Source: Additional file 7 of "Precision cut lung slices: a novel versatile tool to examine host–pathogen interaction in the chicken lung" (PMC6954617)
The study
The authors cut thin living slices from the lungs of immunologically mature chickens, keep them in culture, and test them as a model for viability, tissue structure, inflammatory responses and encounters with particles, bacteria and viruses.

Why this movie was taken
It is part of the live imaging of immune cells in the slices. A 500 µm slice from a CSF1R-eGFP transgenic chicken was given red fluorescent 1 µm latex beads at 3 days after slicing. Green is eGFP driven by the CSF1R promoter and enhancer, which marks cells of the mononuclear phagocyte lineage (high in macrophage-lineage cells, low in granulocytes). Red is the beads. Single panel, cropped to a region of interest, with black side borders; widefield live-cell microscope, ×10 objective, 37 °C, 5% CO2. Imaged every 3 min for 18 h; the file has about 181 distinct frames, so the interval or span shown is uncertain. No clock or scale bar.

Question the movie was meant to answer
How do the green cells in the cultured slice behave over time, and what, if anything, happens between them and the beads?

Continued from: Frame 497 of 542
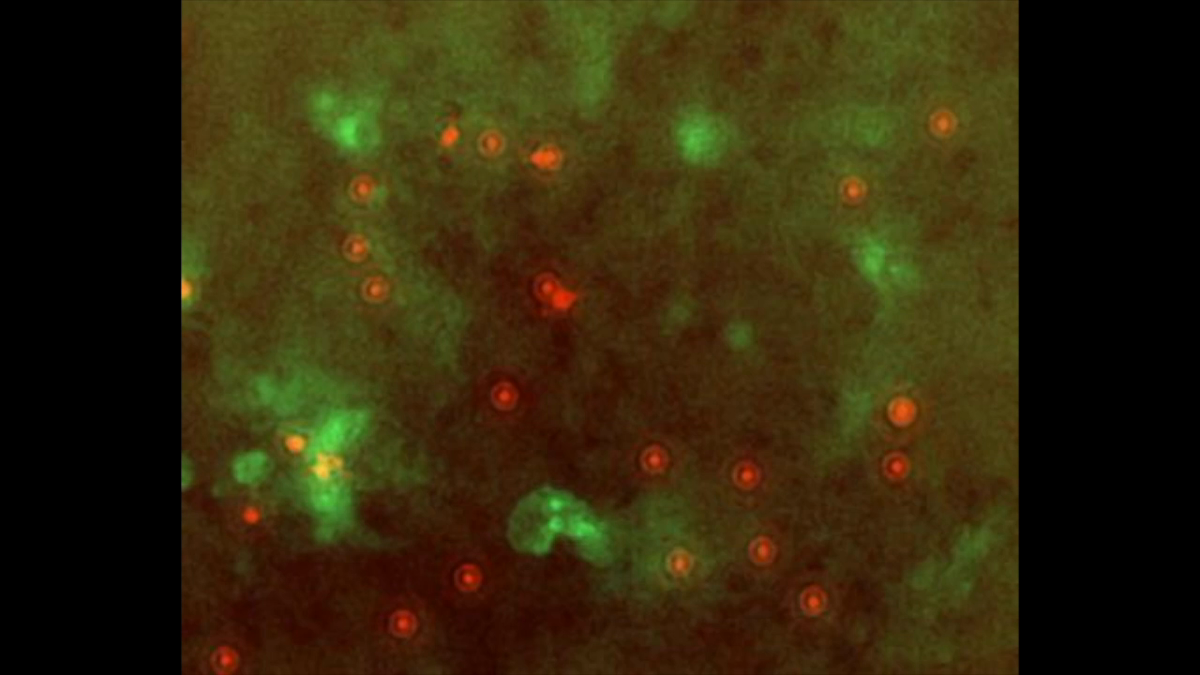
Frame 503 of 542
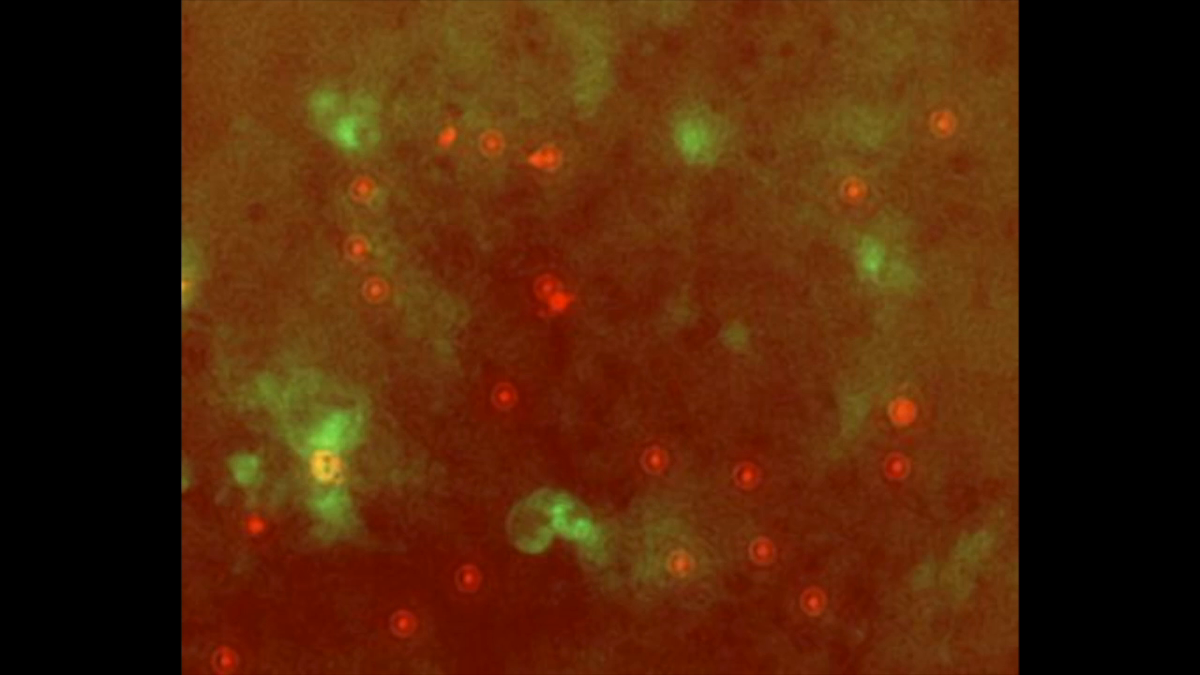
The phagocyte below the cluster draws the shoulder bead into its body, so capture looks firmer than my last note allowed. In one step the bead moves inward over the labelled column, against the tissue creep; in the next it joins the bead held there, and the two become a single ring-shaped image around a dark, subdivided centre. An inward path to the bead already held fits actin-driven pulling, perhaps followed by motor transport along microtubules if it is internalised. The ring gives only slightly more light than two beads, so it is probably two overlapping beads blurred by the cell or by defocus; a small cluster around an unlabelled vacuole is less likely. Since this bead merged and separated before, lasting retention and phagosome closure remain unproven.

The other sharp bead nearby shifts slightly downward without joining, so gathering is selective or depends on contact. The arched phagocyte reshapes its inner lobe around the same bead-free pocket. Rising bead-channel haze accounts for the paler label, not reporter loss.

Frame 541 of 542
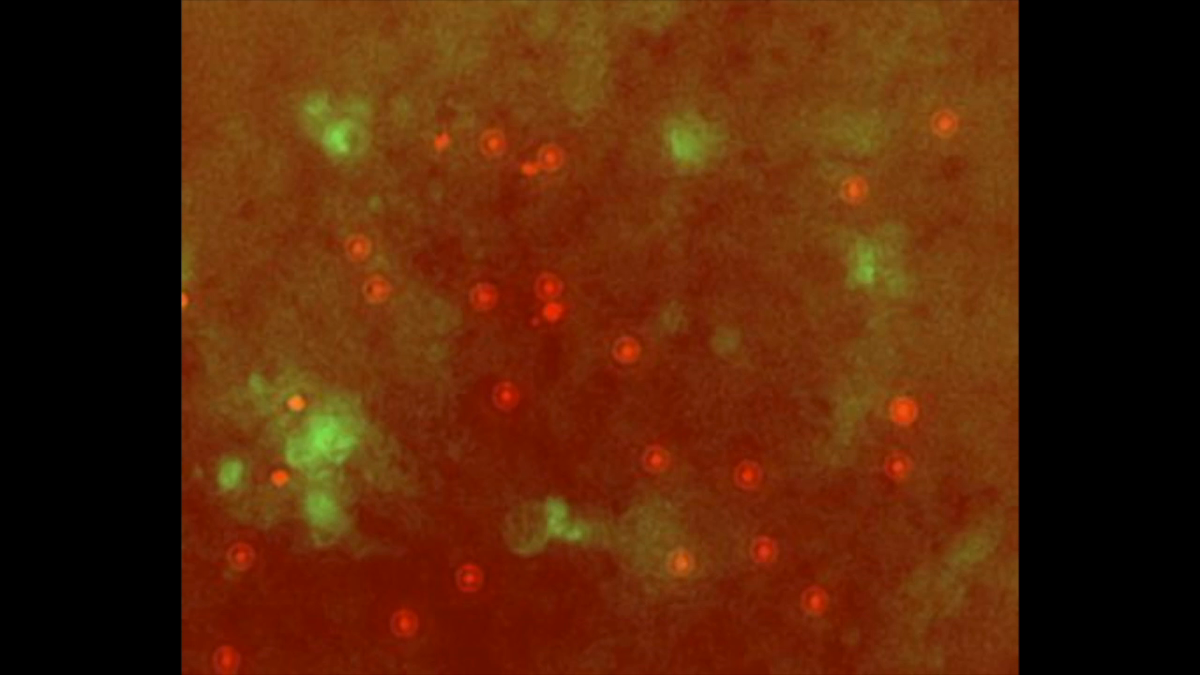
The phagocyte below the cluster loses its central hold on the beads, so capture there was not firm. In a single image the ring resolves into just two sharp beads at the column's margin, as expected of overlapping beads rather than a packed vacuole. They draw slightly closer, then part, one moving to the cell's thin upper sheet and the other into the gap beside a small round neighbour, while the cell body broadens. Surface release or outward transport along processes fits; bead expulsion after true uptake is possible but unproven.

The nearby third bead gains a halo and sinks away from the cell without joining. Elsewhere, a fixed haloed bead is briefly paired with another; both then disappear and two appear across the reporter-poor gap, probably carried by fluid.

The arched phagocyte thins around its bead-free pocket as label gathers in its inner lobe. These phagocytes stay active to the end, but contact is often reversible; the marked bead remains the best uptake candidate.

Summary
In cultured chicken lung, mononuclear phagocytes must meet particles without blood-borne reinforcements, by extending, gripping and contracting, probably through actin and myosin. The file's 542 frames show 181 images, nearly all repeated three times, so one file frame is about 1 min if the interval is 3 min (9 h in all), or 2 min if the span is 18 h.

From frame 1 to 131 (about 2–4 h), phagocytes reshaped and probed, mostly without gripping beads. The slice crept past fixed haloed beads, lurched sideways and partly back at frames 178–184 (3–6 h), then crept sideways. By frame 217 (3.5–7 h), sheet-like cells had apparently rounded up.

Between frames 250 and 259 (4–9 h), one phagocyte surrounded the marked bead and drew it in against the creep; by 307 it had contracted into a compact body. It kept the bead until about frame 394 (6.5–13 h). Its label then drained away by 406 while the bead stayed at the site. From about frame 307, another cell gathered, held and released two beads, both still near it at frame 541. Fewer labelled cells were visible by then, through reporter loss, defocus, drift or falling contrast.

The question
The movie answers the question partly. Some labelled cells stay active to the end: they extend and retract processes, round up and spread, but migrate little relative to the tissue. Most bead overlap is incidental, since cells slide past haloed beads that never move (frames 131–187 and 307–415).

A few contacts are real interactions. The best is the marked bead, pulled into a cell at frames 250–259 and carried with it until the cell lost its label. The bead in the uppermost bright cell also travelled with its cell until both left the field near frame 85. The cell below the cluster repeatedly holds two beads from 307 to 503, but loses its central hold by 541. Capture and carriage are therefore well supported for the marked bead. Closed phagosomes are not shown, because widefield overlap cannot separate inside from on top.

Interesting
1. A labelled cell arches around a round, bead-free pocket from frame 239 onward, clear at 425; by 541 it has thinned beside a faint round body. This could be a large vacuole or an engulfed unlabelled dying cell. Confidence is low. Confocal stacks with membrane, fluid-uptake and apoptosis dyes would distinguish these.

2. Rounded phagocytes lose their label in place within a few images: the marked cell at 394–406, leaving its bead, and the round cluster cell at 415–421, with its outline kept. Membrane rupture fits, since cytosolic GFP escapes quickly from lysing macrophages (PMC5682879), and would both deplete defenders and release their cargo. The fading is certain, its cause is not; focus loss could contribute. A membrane-impermeant death dye, with bead-free and unilluminated controls for bead load and phototoxicity, would test this.

3. Ragged bead images that look like clumps may be only one or two beads. The patch below the cluster gives about the light of two single beads and resolves into exactly two at 505; an unlabelled clump (frames 67–278) keeps the light of one or two beads while changing from ring to branched. Blur through overlying tissue is likely, though a reporter-low cell could be turning them. Confidence is moderate. Focus stacks with bead counts, and stains for heterophils and epithelium, would test this.

